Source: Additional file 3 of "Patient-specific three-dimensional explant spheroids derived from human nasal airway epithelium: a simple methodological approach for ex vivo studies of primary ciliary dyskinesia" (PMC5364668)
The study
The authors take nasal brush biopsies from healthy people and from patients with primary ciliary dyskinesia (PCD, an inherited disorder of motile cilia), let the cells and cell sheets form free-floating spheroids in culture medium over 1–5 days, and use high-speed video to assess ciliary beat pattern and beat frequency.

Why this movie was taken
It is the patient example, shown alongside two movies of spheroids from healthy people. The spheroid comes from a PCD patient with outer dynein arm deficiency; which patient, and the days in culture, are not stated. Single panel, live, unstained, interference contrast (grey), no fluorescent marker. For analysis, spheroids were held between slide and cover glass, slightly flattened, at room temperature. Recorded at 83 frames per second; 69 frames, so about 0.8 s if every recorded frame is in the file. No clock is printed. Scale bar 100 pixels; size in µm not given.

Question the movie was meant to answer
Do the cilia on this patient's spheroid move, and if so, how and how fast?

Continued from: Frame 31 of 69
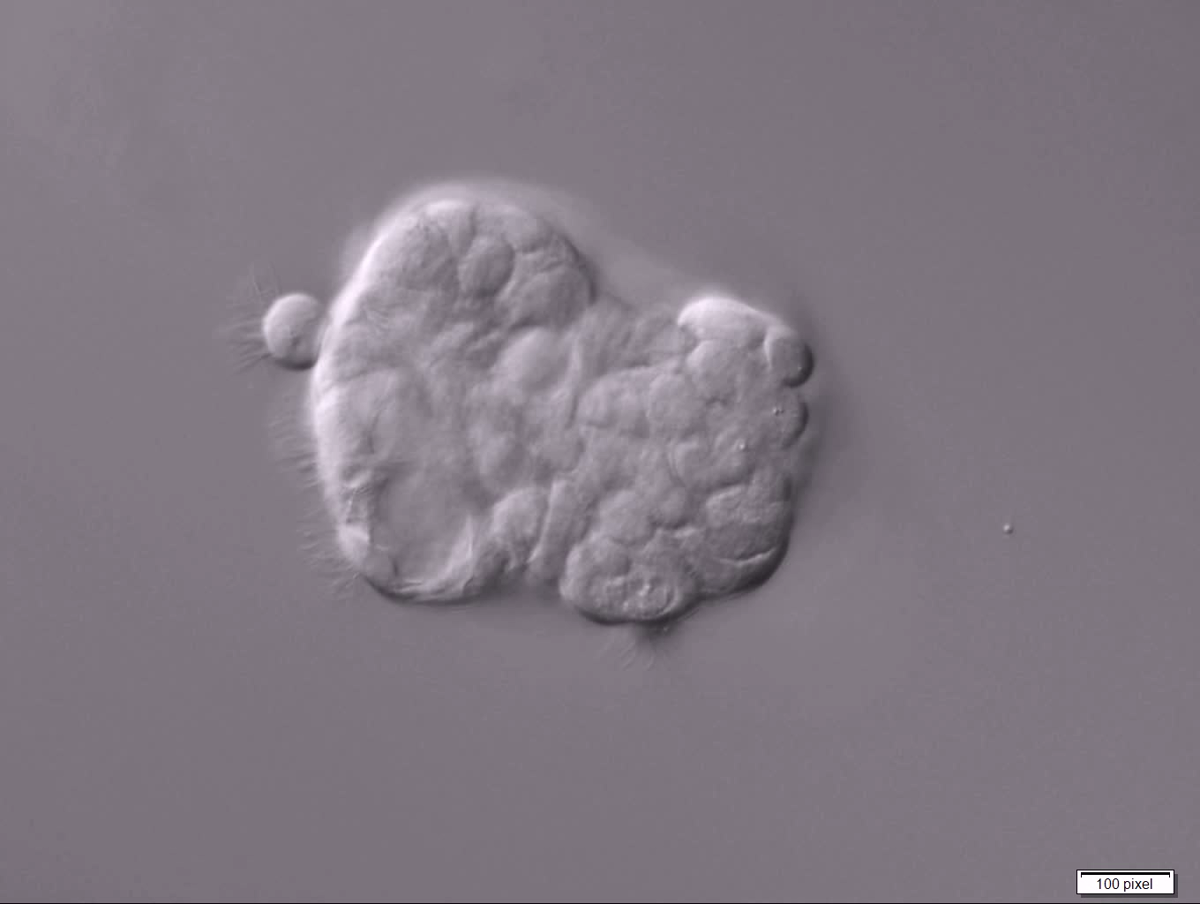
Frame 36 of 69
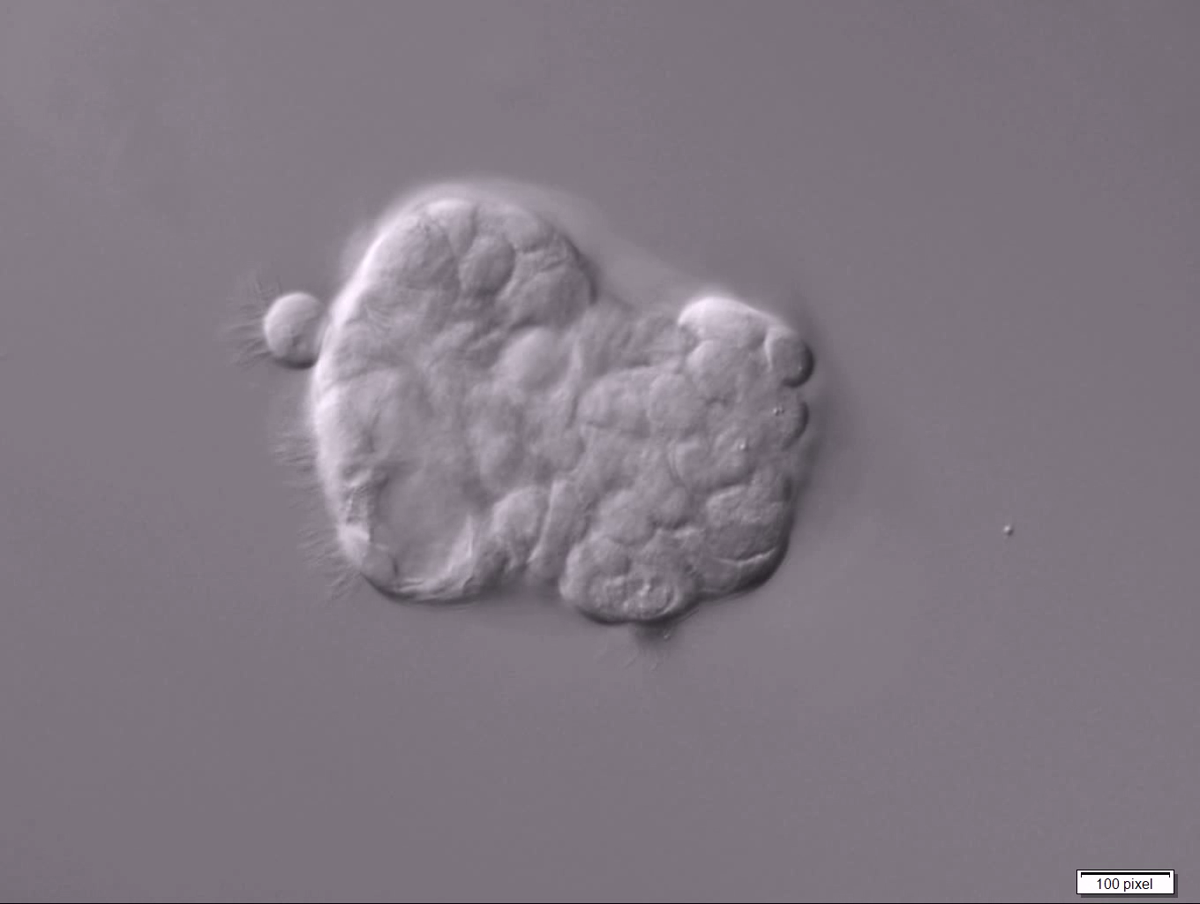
The spheroid makes its sharpest swing so far, turning by about 0.15° within one frame step, about 12 ms. The attached rounded cell is carried about 2% of its diameter away from the flank's lower end, and its cilia ride with it. Both lobes turn together, so ciliary thrust that briefly adds up is a likely cause, though flow from outside the frame cannot be excluded. Apparent changes in the attached cell's fringe therefore mix true bending with this movement. Its lower shafts go on bending in small steps as before, while its long upper ones remain in view.

The smaller lobe's tuft stays extended. Over about 60 ms its curved fan resolves into two hooked shafts standing further out, and the bright point near the base persists. The tuft thus lingers in this posture for several exposures rather than leaving focus. On the larger lobe, the flank cilia rearrange at every exposure and pass through both separate and bundled postures too quickly to follow.

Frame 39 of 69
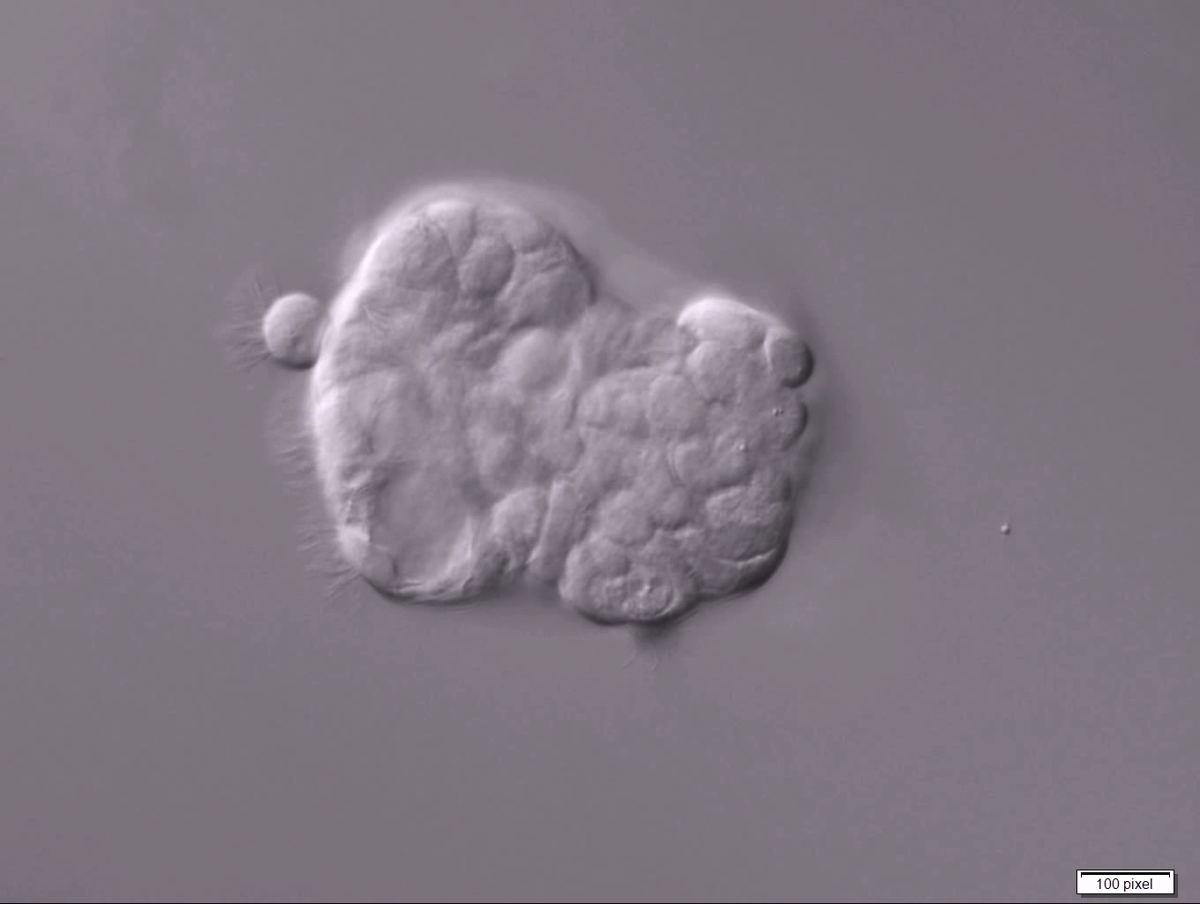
The spheroid peaks in its swing and turns back. Within about 36 ms the attached cell moves slightly further from the flank's lower end, then returns most of the way. The rocking is thus reversible, as expected if the push on the spheroid comes and goes or reverses; elastic attachment to the glass could also return it. The attached cell's lower shafts keep bending in small steps while its upper ones stay long, so part of their apparent recovery is the cell body coming back.

The smaller lobe's tuft keeps its two hooked shafts extended throughout, and the bright point near its base fades. Those shafts were never lost, so this is the late part of the same extended phase, not a new appearance, and it gives no shorter cycle. My estimate of 4–5 beats per second for this tuft stands. The flank cilia rearrange at every exposure, so their more open look at the end shows motion but no cycle.

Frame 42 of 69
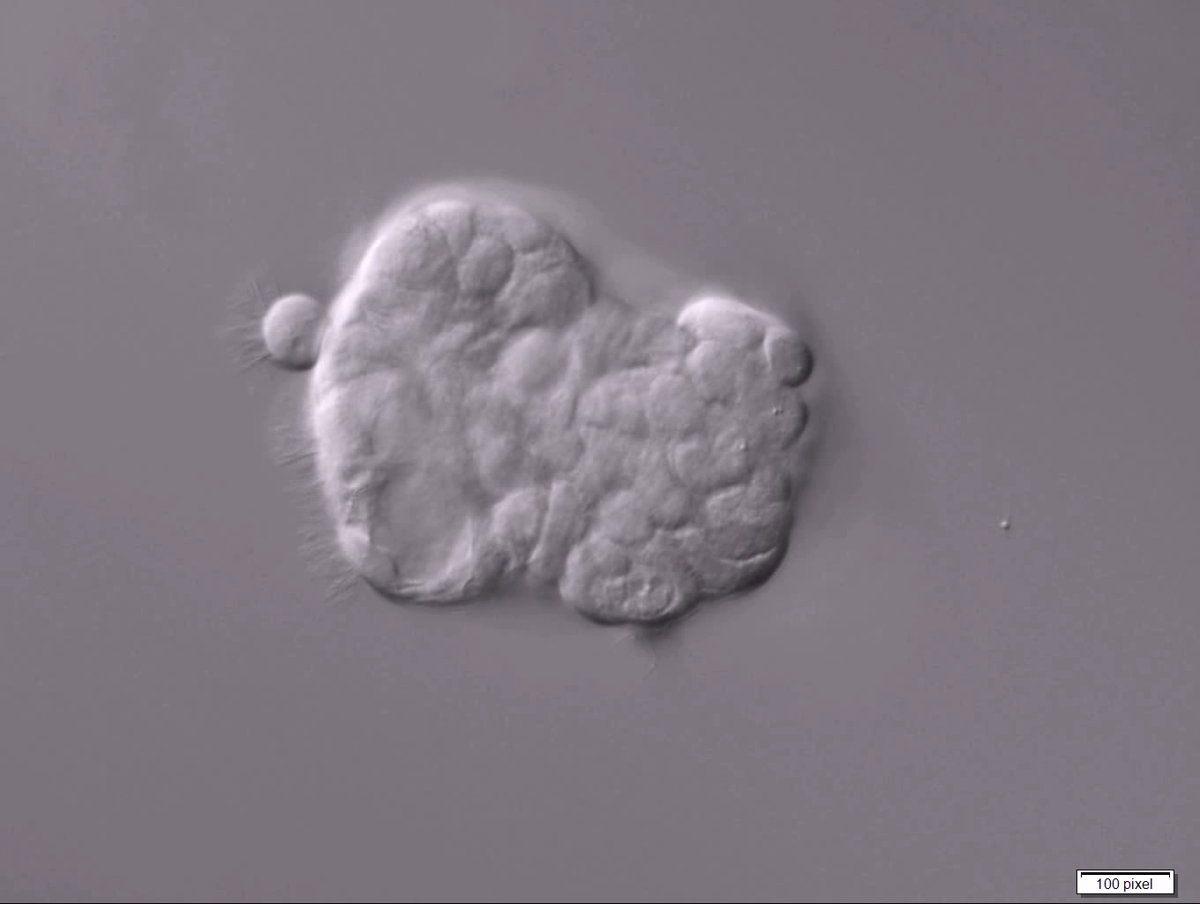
The tuft under the smaller lobe begins its next sweep toward the larger lobe. Over about 36 ms one shaft bends over and lies near the cell surface on that side, while another still stands out with a hooked tip. Its cilia are therefore not all at the same stage, although they keep a broadly similar slow rhythm. The shafts stay in view, so this is bending rather than loss of focus.

The spheroid completes its return and passes slightly beyond its earlier position, turning through almost 0.2° in all. The attached cell rides with it, its upper shafts still long and its lower ones shifting. The flank cilia rearrange between every pair of exposures; their slanting, tighter groups at the end are one of many momentary postures. A rate cannot be taken from how often such postures look alike, so no beat frequency is available for the flank, high or low.

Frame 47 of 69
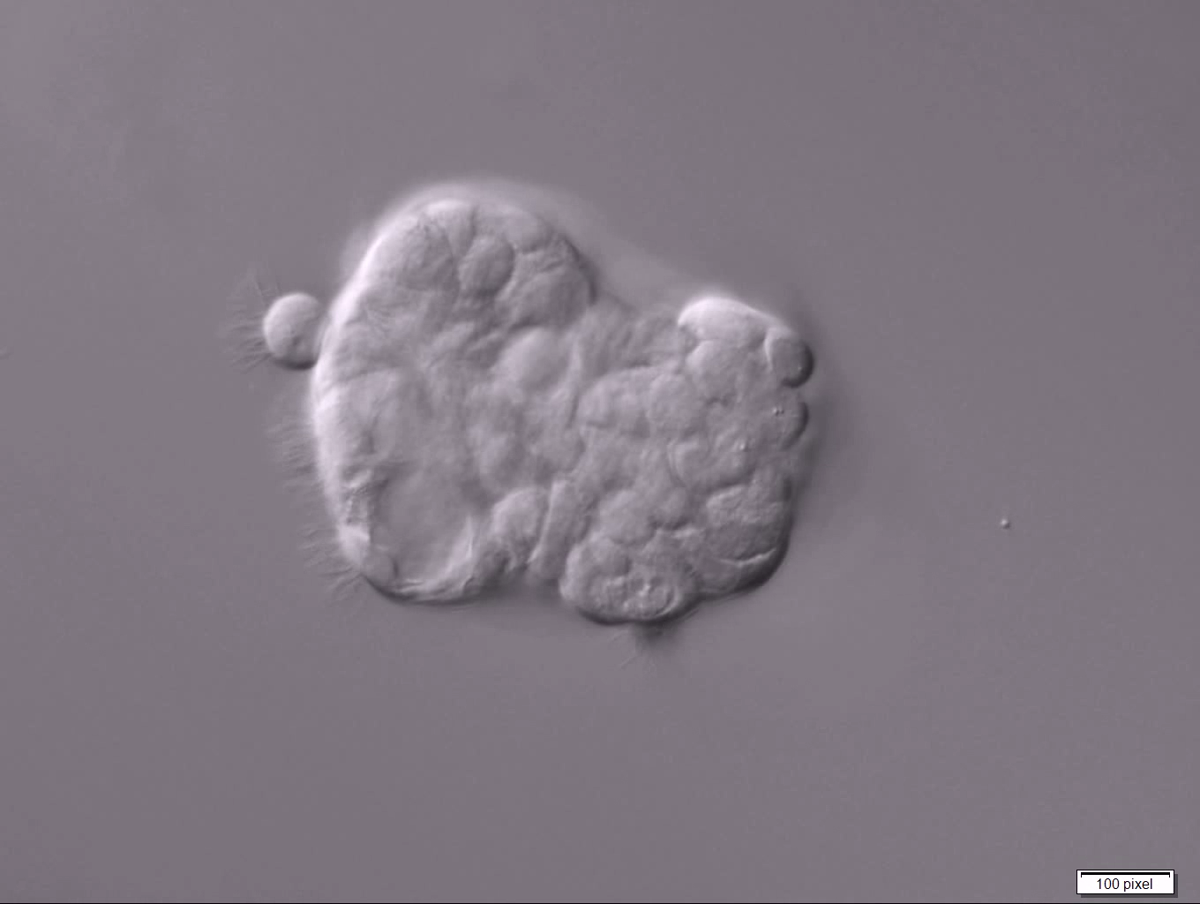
The smaller lobe's tuft continues its sweep toward the larger lobe. Over about 60 ms the shaft that had just bent over becomes longer and clearer along the cell surface, and a fairly straight shaft appears beside the stub as the hooked one fades. The tuft thus moves from its extended posture to its leaning one over several exposures, a slow change that residual dynein force could power.

The spheroid drifts back from its overshoot, with the attached cell carried along, so some of that cell's apparent change is the whole body moving. Its lower shafts keep shifting and its upper ones stay distinct. The flank cilia rearrange at every exposure and show separate, hooked shafts at the end. The tuft and flank clearly run at different speeds, so one beat frequency could not describe this spheroid. Whether fluid is transported effectively is not measured here.

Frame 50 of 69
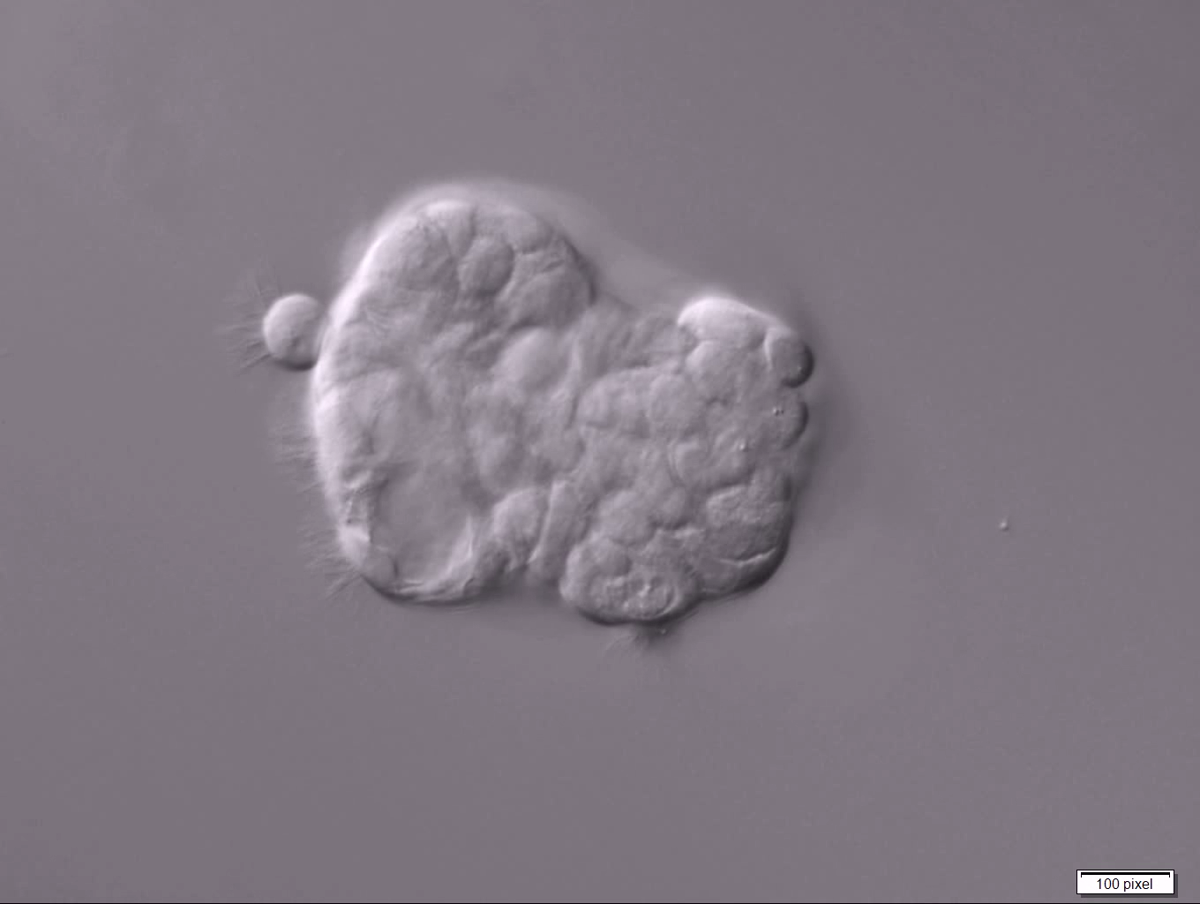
The tuft under the smaller lobe now gives a repeating rhythm. Within about 36 ms its straight shaft folds over, a long curved shaft lies along the cell surface toward the larger lobe, and the bright point near its base returns. That point has now come on at intervals of about 0.20 and 0.22 s, or roughly 4.6–4.9 beats per second, matching the return of similar fans. The rate assumes that no frames were dropped. A slow, regular beat is plausible for axonemes short of outer-arm power at room temperature.

The flank cilia go on changing at each exposure, ending in denser mid-flank bundles with the lowest shafts still splayed. The attached cell's lower cilia look longer and straighter as the spheroid rocks slightly toward the flank's lower end, so part of that change is the body moving. Timing differs between patches, but only the tuft can be timed.

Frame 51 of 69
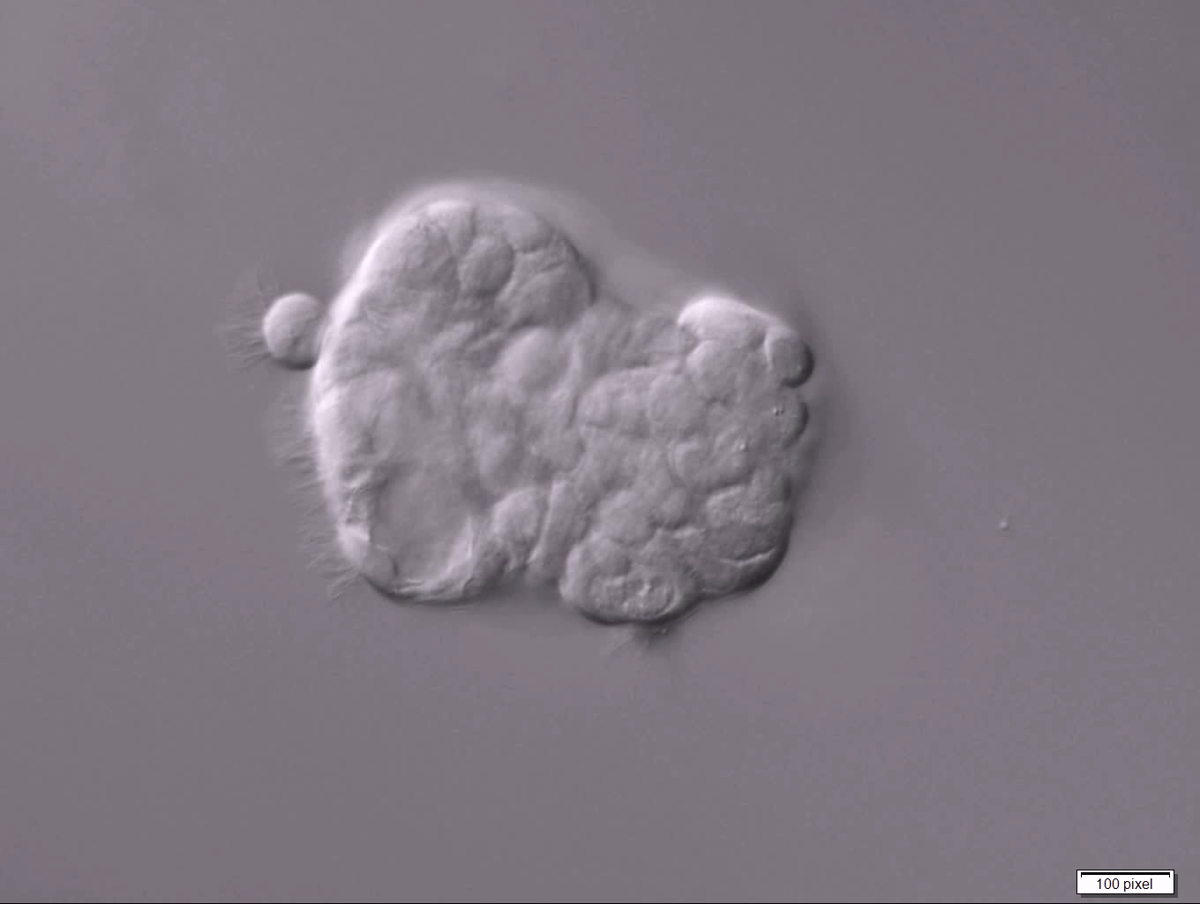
The flank cilia rearrange across this single frame step, about 12 ms, but no more than in most other steps, so it is not an exceptional stroke. The mid-flank bundles give way to separate, slanting shafts and the lower fringe looks more curved. The resemblance to the hooked posture about 0.35 s ago is loose, because the individual shafts do not coincide. Motion this fast within one exposure interval is itself informative: these axonemes are neither immotile nor slow.

The spheroid turns back by about a tenth of a degree in the same step and carries the attached cell with it, so the loss of straight reach in that cell's lower shafts cannot be read as a stroke shared with the flank. The smaller lobe's tuft stays curved over, with the bright point near its base still present, as expected early in a slow stage of its beat.

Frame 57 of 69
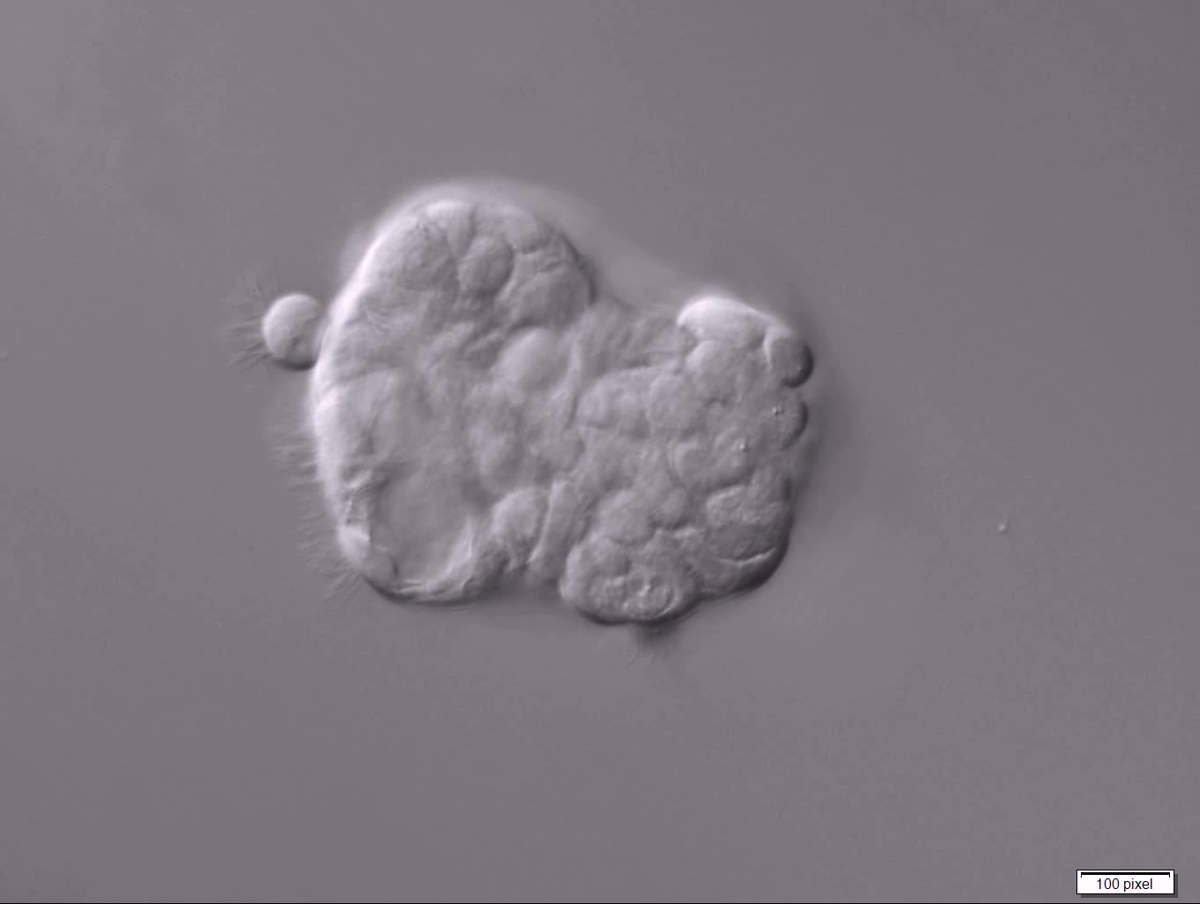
The tuft under the smaller lobe lifts off from its leaning posture again. Over about 72 ms the shafts lying toward the larger lobe first spread as a fan, then stand out beside the stub with hooked tips, and the bright point near the base fades. The tuft thus repeats the order seen before: lean, fan, extension. Elastic recoil of the axonemes, a stroke powered by residual dynein, or both could raise them.

The flank cilia rearrange at every exposure while this slow return runs its course; the shorter mid-flank comb and splayed lowest shafts at the end are momentary. The attached cell's long upper shafts stay spread and its lower ones keep bending in small steps. The cell bodies shift only slightly and the distant particle moves little, so the tuft's excursion is not carried by broad fluid flow.

